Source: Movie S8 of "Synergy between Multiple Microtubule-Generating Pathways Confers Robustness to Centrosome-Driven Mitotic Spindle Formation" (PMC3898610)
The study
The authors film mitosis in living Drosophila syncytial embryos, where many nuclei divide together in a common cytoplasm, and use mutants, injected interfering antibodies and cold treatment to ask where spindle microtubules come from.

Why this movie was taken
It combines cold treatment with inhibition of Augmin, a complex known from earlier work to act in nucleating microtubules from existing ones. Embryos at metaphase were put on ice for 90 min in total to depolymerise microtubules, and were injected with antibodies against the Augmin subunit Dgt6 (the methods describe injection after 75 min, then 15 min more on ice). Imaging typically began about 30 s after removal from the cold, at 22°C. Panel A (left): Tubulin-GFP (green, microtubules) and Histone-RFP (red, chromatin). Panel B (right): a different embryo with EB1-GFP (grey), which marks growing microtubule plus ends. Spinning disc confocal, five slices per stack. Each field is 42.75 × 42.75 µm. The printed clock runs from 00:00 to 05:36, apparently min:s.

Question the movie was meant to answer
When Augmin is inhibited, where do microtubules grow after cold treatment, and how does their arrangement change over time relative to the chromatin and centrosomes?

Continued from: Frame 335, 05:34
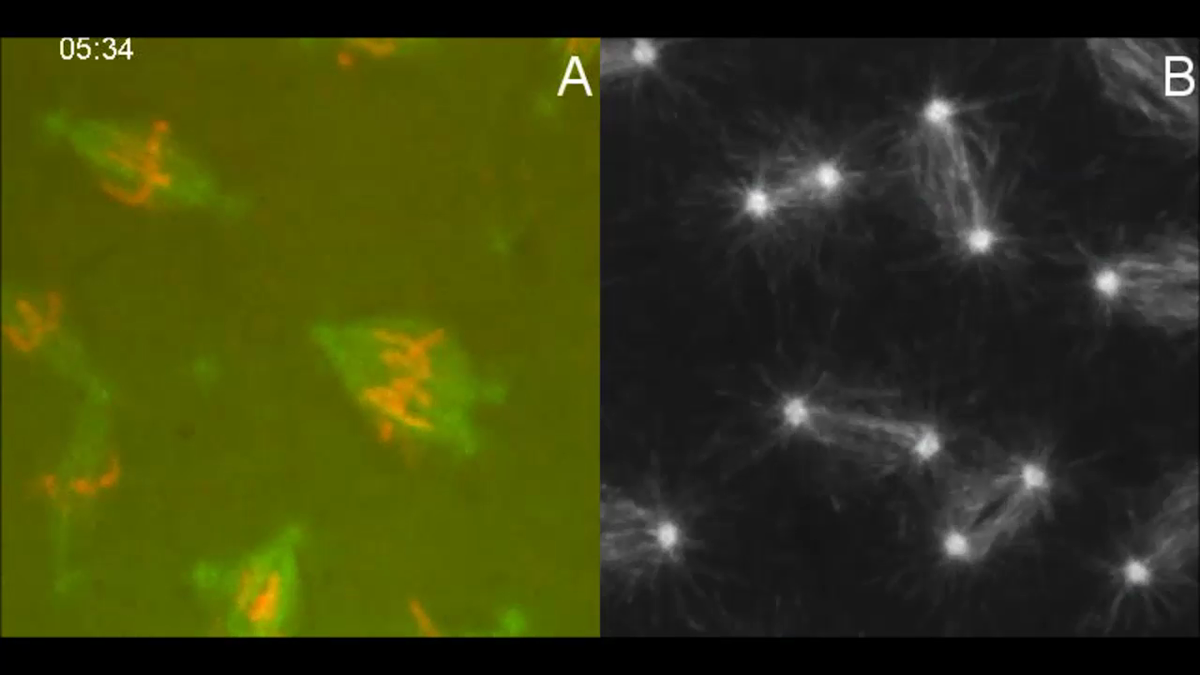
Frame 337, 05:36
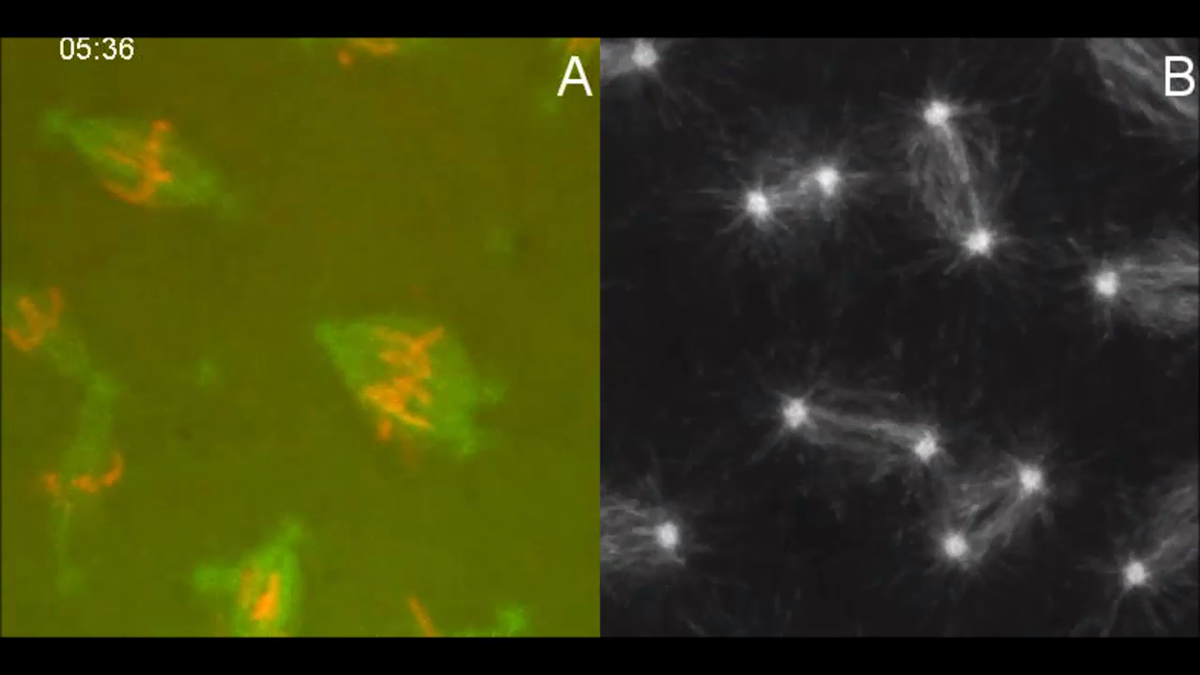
The spindles hold their architecture over these last two seconds while plus ends keep turning over inside them. In panel B, EB1 strands in the upper-right spindle shift from a strong axial streak to a more dispersed, bowed array, and short astral comets stand out around its lower pole. In the lower-right spindle, individual strands shift but the dimmer axial gap between its two EB1 bands remains. A gap that outlasts many comets suggests a stable structure, perhaps chromosomes or microtubules that are not growing, though panel B has no marker to tell which. Pole spacings change by about 0.3 µm or less, too little to extend the shortening trend.

In panel A, the tripolar and shared-pole arrays persist, with chromosomes still in ragged groups and no anaphase. Across the movie, growth begins at centrosomes and becomes dense only where their microtubules meet chromatin, with no separate chromatin-centred focus seen. This is consistent with Augmin inhibition leaving centrosomal nucleation as the main source, but attributing it to Augmin needs the uninhibited control.

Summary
Spindles here are built from centrosomes that nucleate microtubules, and chromatin seems to decide which ones persist. At 00:00, soon after rewarming, EB1 comets radiate from every centrosome into long asters, while chromatin lies in condensed masses without arrays. This burst then gives way to shorter, less synchronous comets (00:50–01:06) as the asters turn over. From about 01:06, Tubulin-GFP strands run from centrosomes into chromatin and thicken into fans by 01:20–01:46, probably through kinetochore capture and bundling. Opposing centrosomes add fans around 01:56–02:26, making bipolar and some multipolar arrays. By 03:32 many are spindle-like. Pole spacing then diverges: some spindles shorten, one lengthens and others hold. Two neighbouring spindles merge around a shared pole by 05:10. Chromosomes gather into ragged bands, but no tight metaphase plate or anaphase is visible by 05:36. Throughout, centrosomes keep emitting plus ends.

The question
With Augmin inhibited, microtubules regrow first and mainly from centrosomes. They begin as radial asters (00:00), enter chromatin from the pole side (01:06–01:46), and become dense pole-to-chromatin arrays (02:26) and then compact but irregular spindles (04:14, 05:36). No separate chromatin-centred focus appears. Between paired poles, EB1 stays weakest midway and overtakes the nearer-pole zones only after about 02:00 to 03:30, depending on the spindle. In a companion cold-regrowth movie from the same study, apparently without Augmin inhibition, EB1 instead appears among the chromosomes and is strongest midway within about 10–20 s, with a dense spindle by 00:50. A review likewise describes normal regrowth after cold as almost exclusively chromatin-driven, and this pathway as abolished by Augmin inhibition (PMC4659922). The contrast makes loss of early chromatin-driven growth the likely effect of anti-Dgt6, although the companion has no matched control injection. The later mid-spindle rise could be plus ends arriving from both poles or some internal nucleation; the movie cannot separate these, panel B has no chromatin marker, and the first 30 s or so are unseen.

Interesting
First, pole spacing changes in opposite directions. In panel B the upper-left pair closes from about 14.5 µm at 00:00 to 12 µm at 02:26 and 5 µm at 05:36, and the lowest spindle in panel A closes from about 12 to 7 µm, mostly between 02:00 and 04:06. The lower-right EB1 pair first separates from about 9 to 12 µm (01:32–02:50), then closes to 7 µm; the upper-right pair widens from about 7.5 to 9.5 µm and then holds; and panel A's upper-left spindle lengthens from about 12 to 14 µm after 03:32. Without cold, Augmin-impaired embryo spindles are long and sparse (PMC5450317), so shortening is not a simple consequence of Augmin loss. Kinesin-5, Ncd and chromosome tension may be balanced differently in each spindle. The measurements are sound in projection, the cause uncertain: full z-stacks would exclude tilt, and Ncd loss should reduce shortening.

Second, neighbouring nuclei share centrosomes, and one pair forms a tripolar array by 05:10. Long early asters may capture neighbouring chromosomes. I am fairly confident of the sharing, less of the cause; compare its frequency with and without anti-Dgt6, marking centrosomes and kinetochores.

Third, a centrosome far from visible chromatin never builds dense bundles. Chromatin may supply stabilisation through Ran or kinetochores. Confidence is moderate, since chromatin could lie out of focus; deep stacks and Ran or kinetochore inhibition would test it.

